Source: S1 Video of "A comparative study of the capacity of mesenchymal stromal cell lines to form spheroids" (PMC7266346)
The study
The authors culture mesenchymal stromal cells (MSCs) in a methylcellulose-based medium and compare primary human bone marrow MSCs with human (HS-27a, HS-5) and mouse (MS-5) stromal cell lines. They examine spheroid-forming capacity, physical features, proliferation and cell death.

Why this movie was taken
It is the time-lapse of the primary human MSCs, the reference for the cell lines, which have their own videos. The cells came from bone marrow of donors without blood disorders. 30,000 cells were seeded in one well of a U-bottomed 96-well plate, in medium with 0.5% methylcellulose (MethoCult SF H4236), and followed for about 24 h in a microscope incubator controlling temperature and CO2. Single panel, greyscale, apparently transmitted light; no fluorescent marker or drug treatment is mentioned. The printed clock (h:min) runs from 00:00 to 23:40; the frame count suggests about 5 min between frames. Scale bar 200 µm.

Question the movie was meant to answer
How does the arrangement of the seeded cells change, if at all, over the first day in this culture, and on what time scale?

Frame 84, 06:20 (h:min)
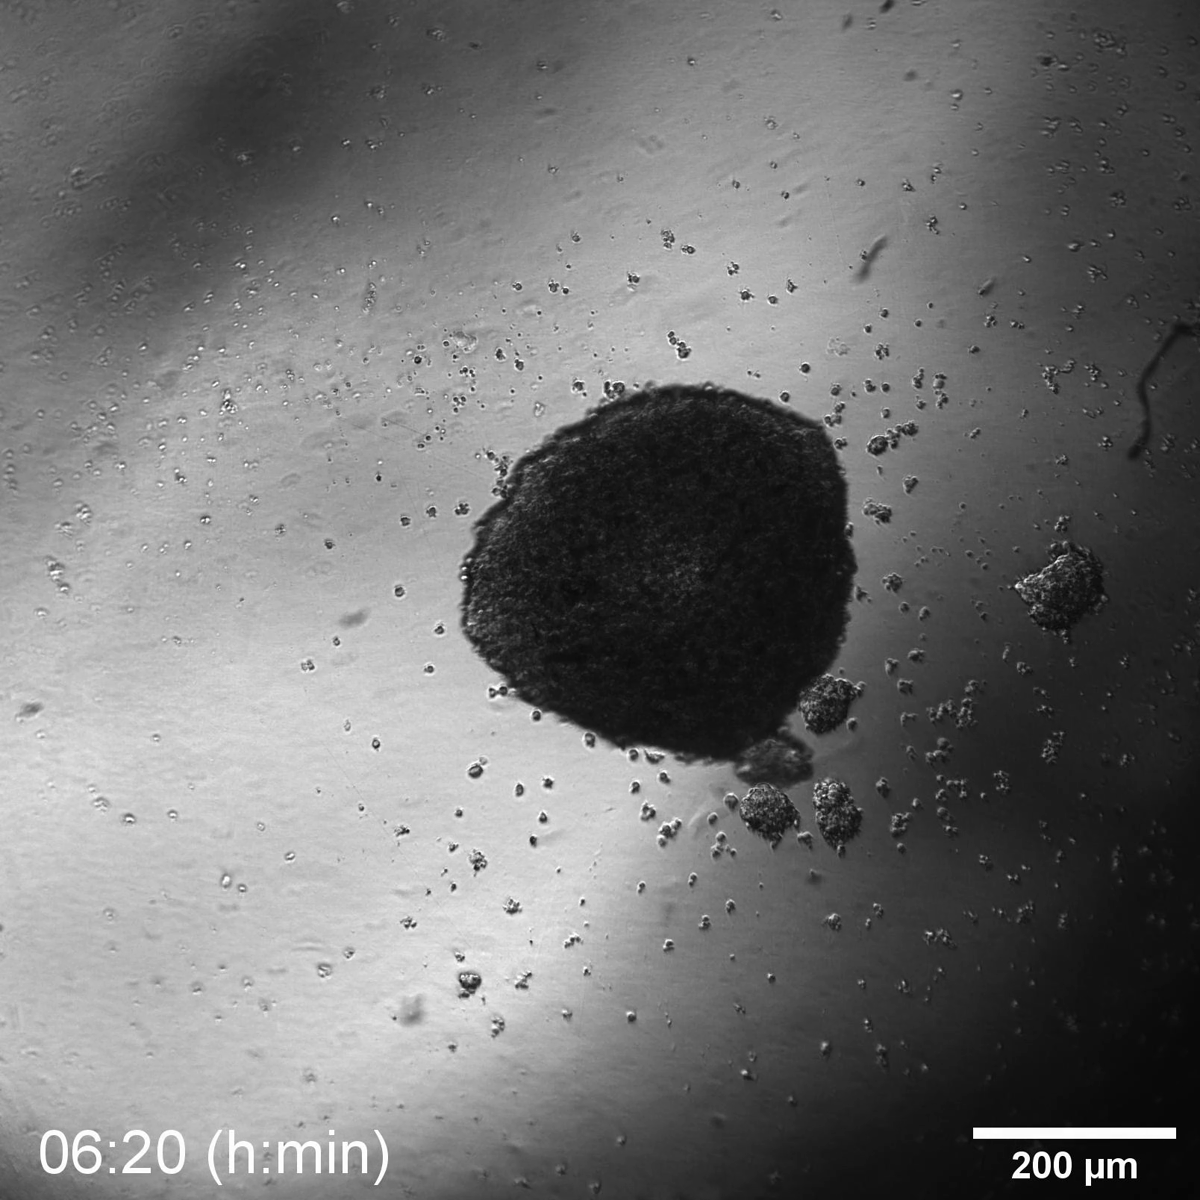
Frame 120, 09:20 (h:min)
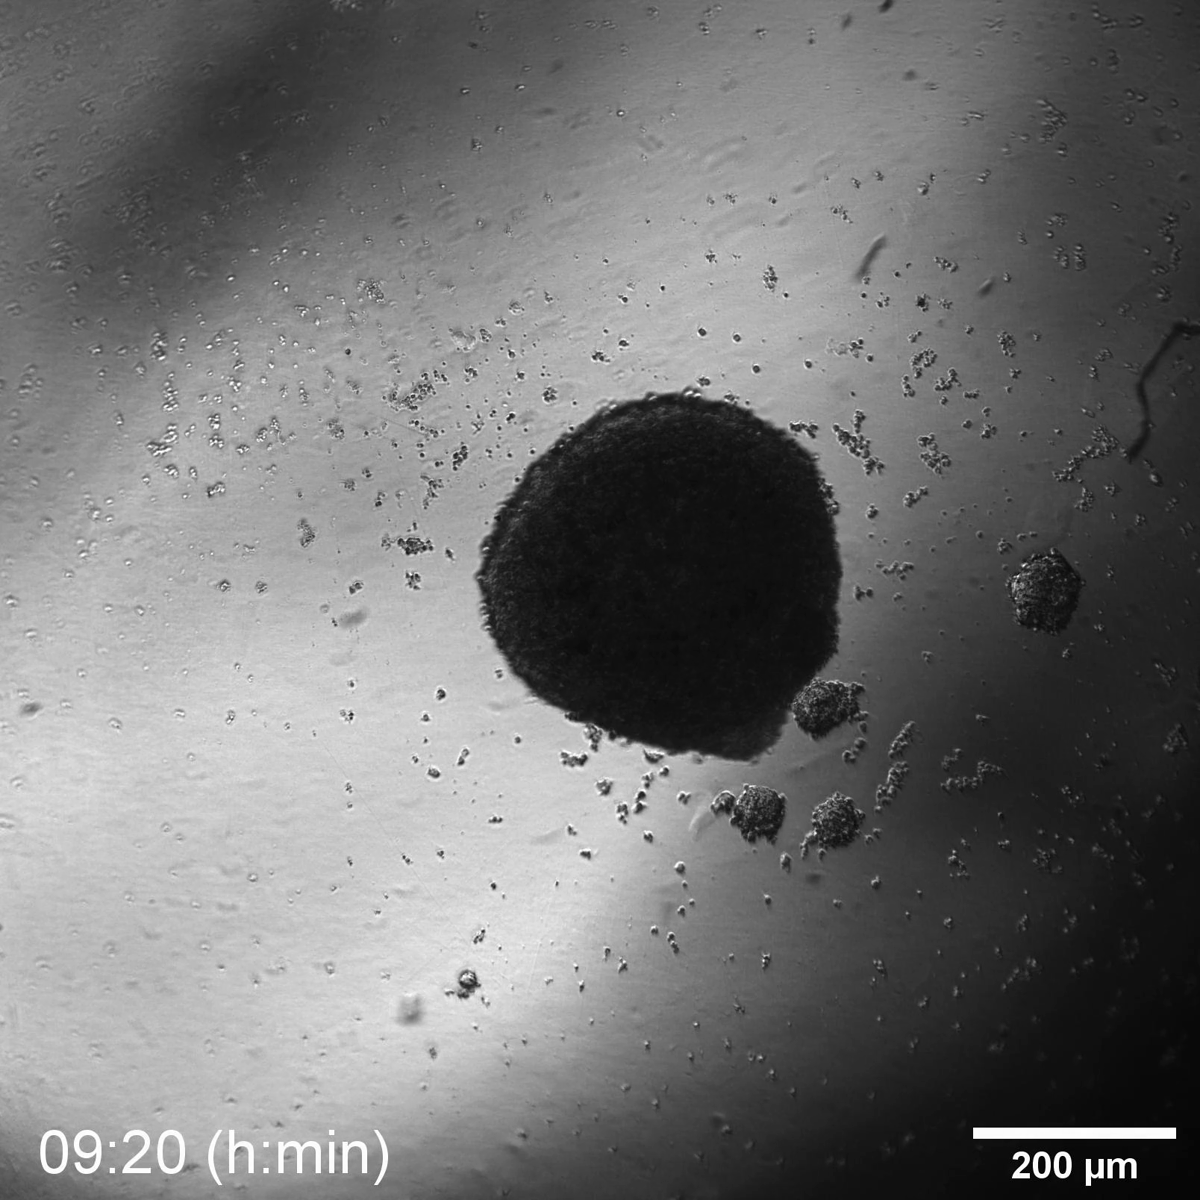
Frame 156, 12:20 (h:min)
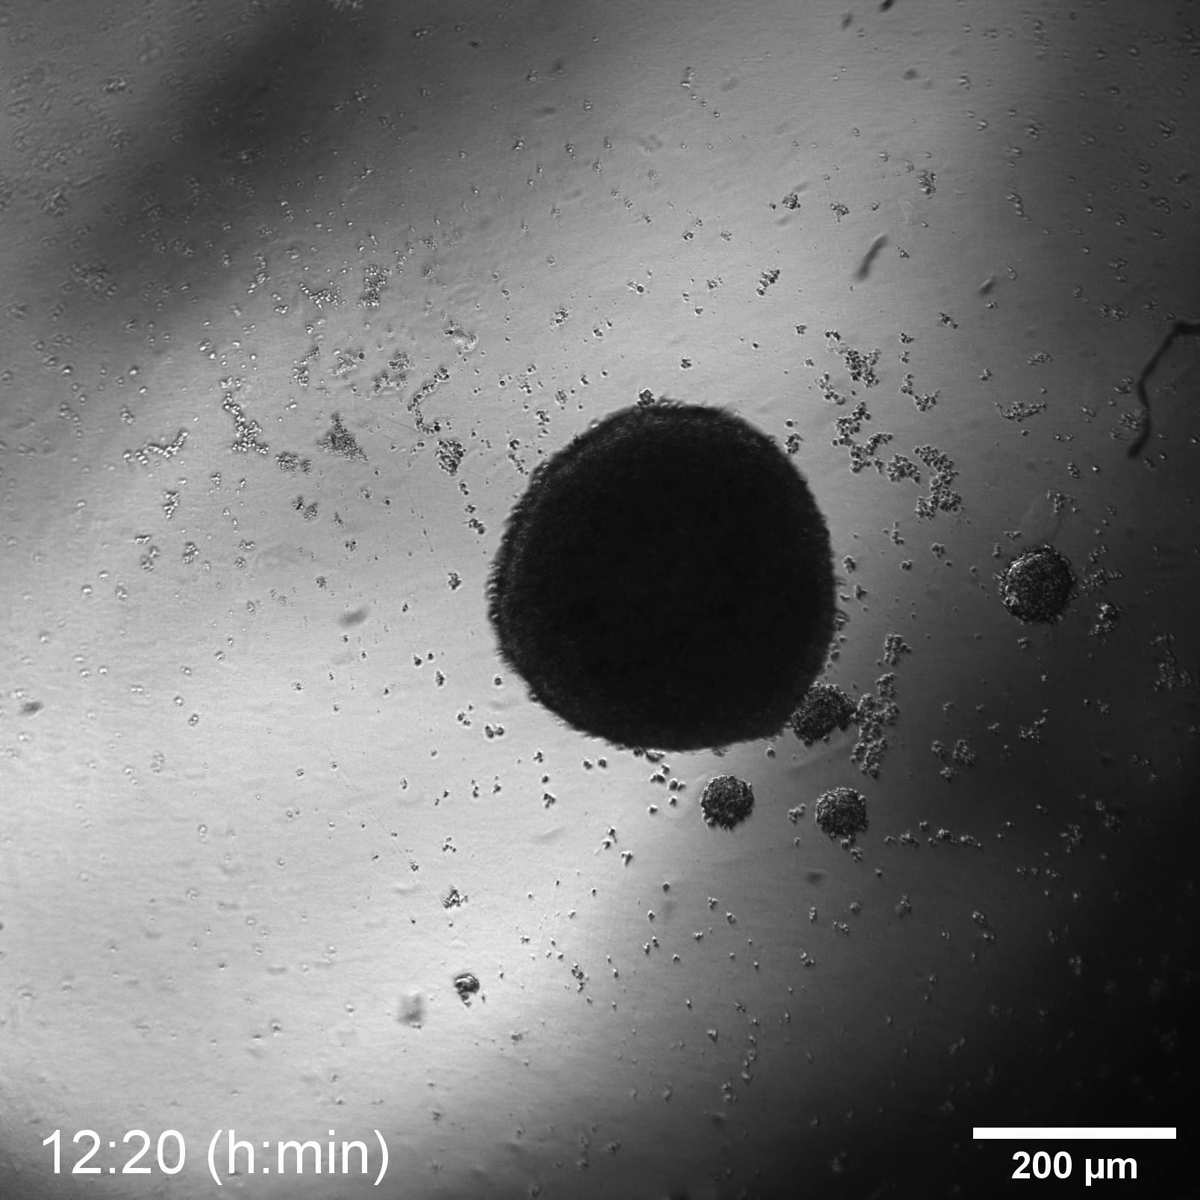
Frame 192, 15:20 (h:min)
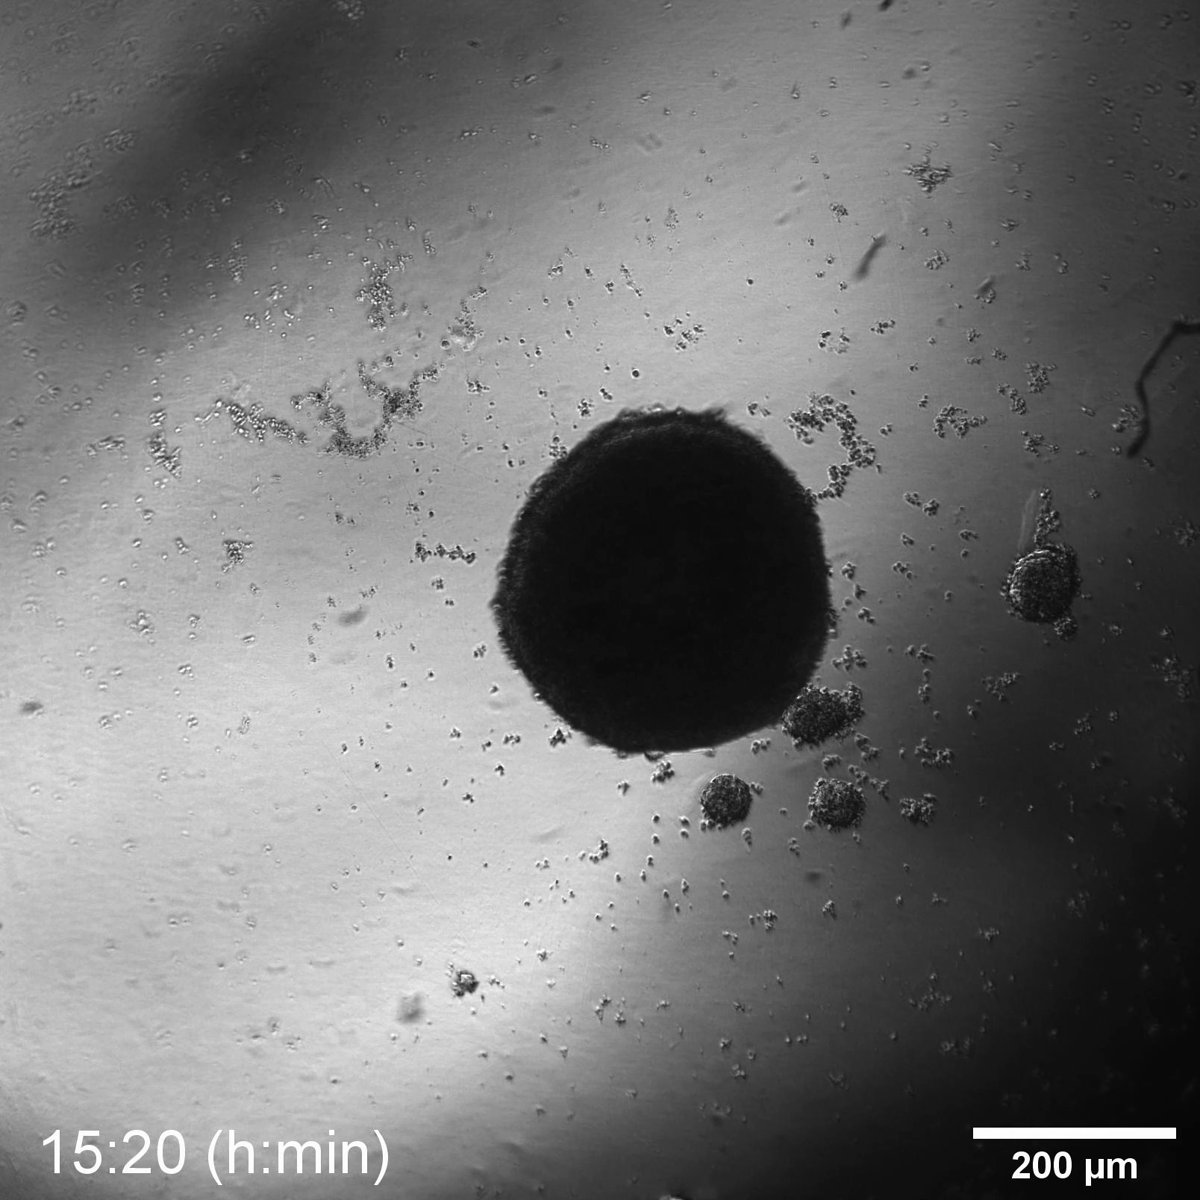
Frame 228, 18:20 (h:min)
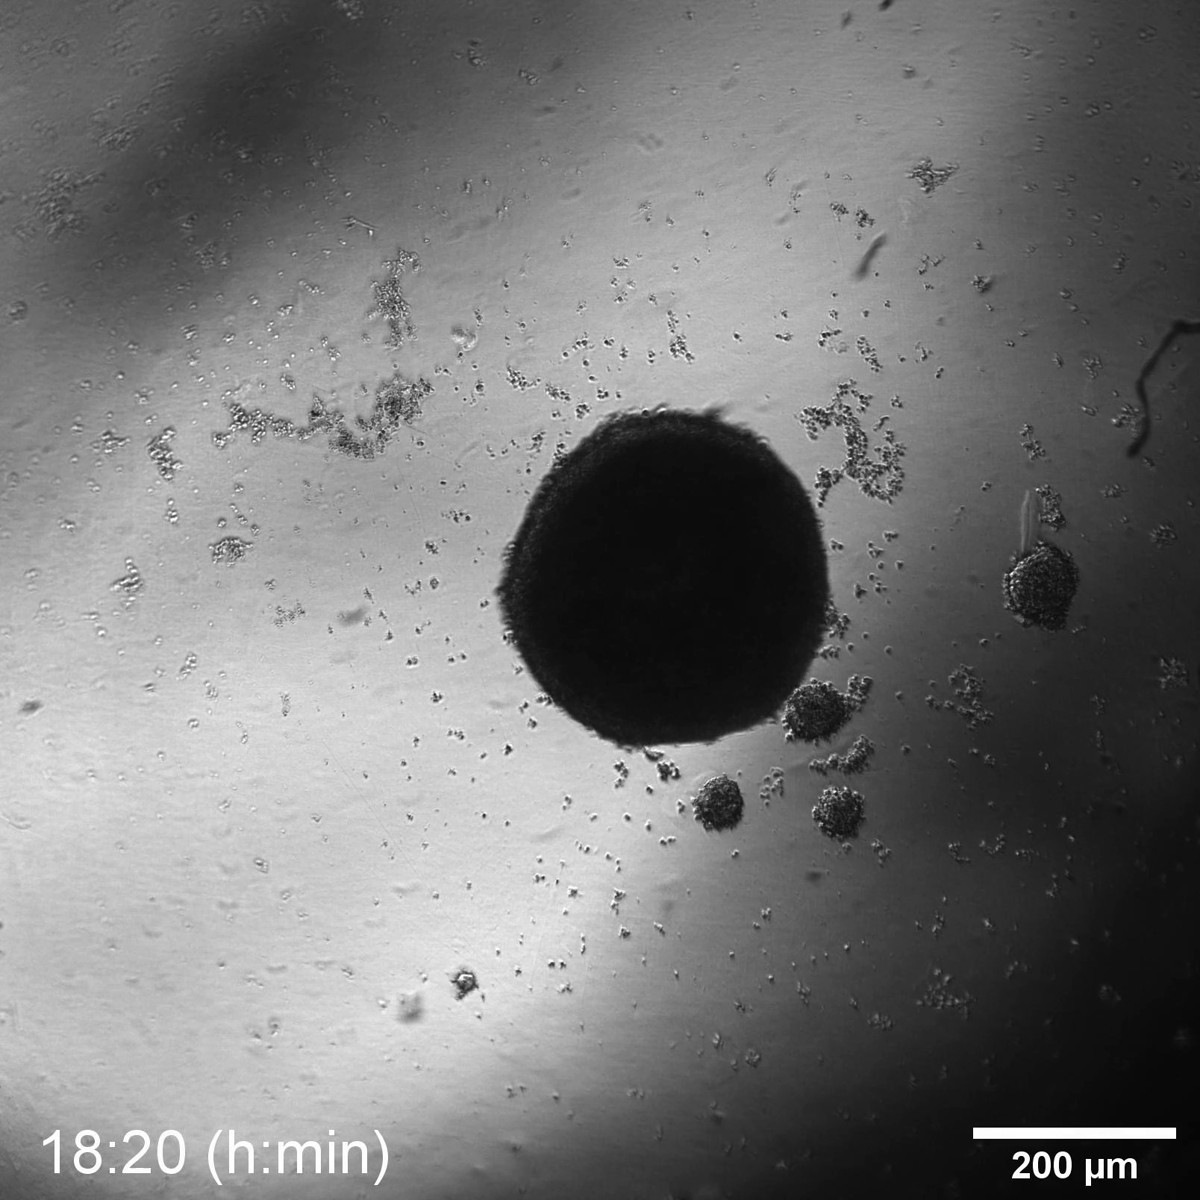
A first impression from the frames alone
A compact satellite lies beside the spheroid for over 17 h without fusing, while a neighbouring lobe is absorbed. Frames: the lower lobe was linked by a neck from early on. It shortened, sank in and was smoothed away by about 12:20. The adjacent rounded satellite keeps a sharp boundary to 23:40, and a clear gap opened between them when the spheroid moved around 19:20-20:20. The satellite still took in loose cells at about 19:35-21:20, so it had not lost all adhesiveness. Established knowledge: two cohesive aggregates in real contact normally coalesce over hours. Inference: (a) they overlap only in projection, beneath an overhang; (b) the satellite is pinned to the floor; or (c) tissue that compacts before contact forms a surface that resists fusion, so early continuity matters more than proximity. Option (c) would be the new biology.

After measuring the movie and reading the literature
One small clump stays separate beside a spheroid
One small clump of human stromal cells stayed separate at the edge of a large cell ball for a day-long movie and did not follow when the ball shifted, most likely because it lay on the well floor under the ball's curved edge without firm attachment, although the single flat view cannot show whether they touched.

What could not be tested comes first. The movie is one flat view, so it cannot show whether the satellite and spheroid touch, and nobody forced them into contact. Any cause of the failure to fuse is inference from one satellite in one well.

The outcome is real: 1 satellite of 1 keeps its outline to the end, and the neighbouring lobe is absorbed by about 12 h. The timing needs correcting. At frame 72 a gap of about 25-42 µm lay between satellite and margin; the satellite reached the margin in one step at 06:15-06:20. Close apposition in projection then lasted about 12 h.

Weak attachment is the best reading. The lobe is blurred and the satellites sharp, so they lie at different depths. A sharp cluster passes across the blurred lobe and comes out free, so overlap need not mean touching. In the one large late excursion the spheroid moved 25 µm sideways and 27 µm up and the satellite stayed within about 3 px, with no visible tether. Against this, the satellite partly followed the margin in the early hours (20 px by frame 134), its track is imperfect, and the automatic test scored a gap in only 18 of 209 frames. Light contact that later broke remains possible.

Is it evidence that compaction blocks fusion? The counts are mixed. Of 4 rounded satellites next to a main body or lobe in the two informative movies, 3 stayed apart and 1 was apparently taken in: it rolled in at frame 108, slid under the edge, faded as a dark disc, and was not exposed when the margin later retreated past the centre of its old position. That it fused is inferred. Both satellite pairs that met merged (2 of 2), but the human pair was young and loose and its shape measure noisy. So compaction-linked resistance is neither shown nor excluded; I give it 0.12 as the cause for this satellite. The lobe is not an equal comparison, since it was joined tissue from the start.

The paper's passages and Figs 1-3 do not describe this; Figs 4-7 and S1-S3 Figs were not opened. The nearest paper, PMC10419262, reports satellites in concave wells that variously fuse with the parent or stay apart, and PMC8358442 reports mature ovarian spheroids that do not coalesce. What is left as new is one more example, in bone marrow MSCs. A side view would settle it.

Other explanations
(1) Light or intermittent contact with very slow or failed fusion, later broken: 0.15. For: early co-drift and long apposition. Against: left behind at frames 228-250 with no tether. (2) A surface that resists fusion after compaction (option c): 0.12. Counts for: of 4 rounded satellites that came next to a main body or its lobe in projection, 3 did not join (A; B beside the lobe, frames 61-100; the MS-5 one), though true contact is unknown for all. Counts against: 1 of 4 was apparently taken in (inferred from non-reappearance, its age unknown), and 2 of 2 satellite-satellite meetings merged: hMSC frames 72 to about 105, MS-5 from about frame 160. These are weak: the hMSC pair was young and loose; its axis ratio was noisy (1.99 at 72, 1.19 at 101, 1.52 at 105); MS-5 fell from 1.76 to 1.21 with an outlier of 1.18 at 175; satellites need not behave like a large spheroid. (3) Floor pinning as sole cause: 0.08. For: A nearly still from frame 134. Against: it moved about 40 µm at 83-84 and drifted afterwards.

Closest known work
Nearest: PMC10419262 (opened, passages): in concave agarose wells DU 145 satellites form near a parent spheroid; some drift to it and fuse, others merge with neighbours and keep a distance from the parent to 48 h. Same mixed outcome; differs in cells and in adding a second batch. PMC8358442 (opened, passages): mature ovarian cancer spheroids with a matrix coat do not coalesce while early ones do, which is option (c) already in print in other cells. PMC7387529 (opened, passages): limbal MSC spheroids fuse, 3-day ones faster than 7-day ones. PMC9461702: keyword search gave no match, abstract only. Left as new: only one further example, in primary bone marrow MSCs, of a satellite that stays apart.

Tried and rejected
Segmentation of A after contact failed, replaced by template tracking and a kymograph. Far-satellite track jumped to another object, discarded. First tracking script gave no output. Fixed-threshold gap count misses visible gaps and is not used as a duration. Automatic detection of the swallowed satellite's disc failed after frame 128, so its fusion is only inferred. Splicing rejected; stage drift too small to explain the 25-27 µm excursion, though one mark was poorly matched.

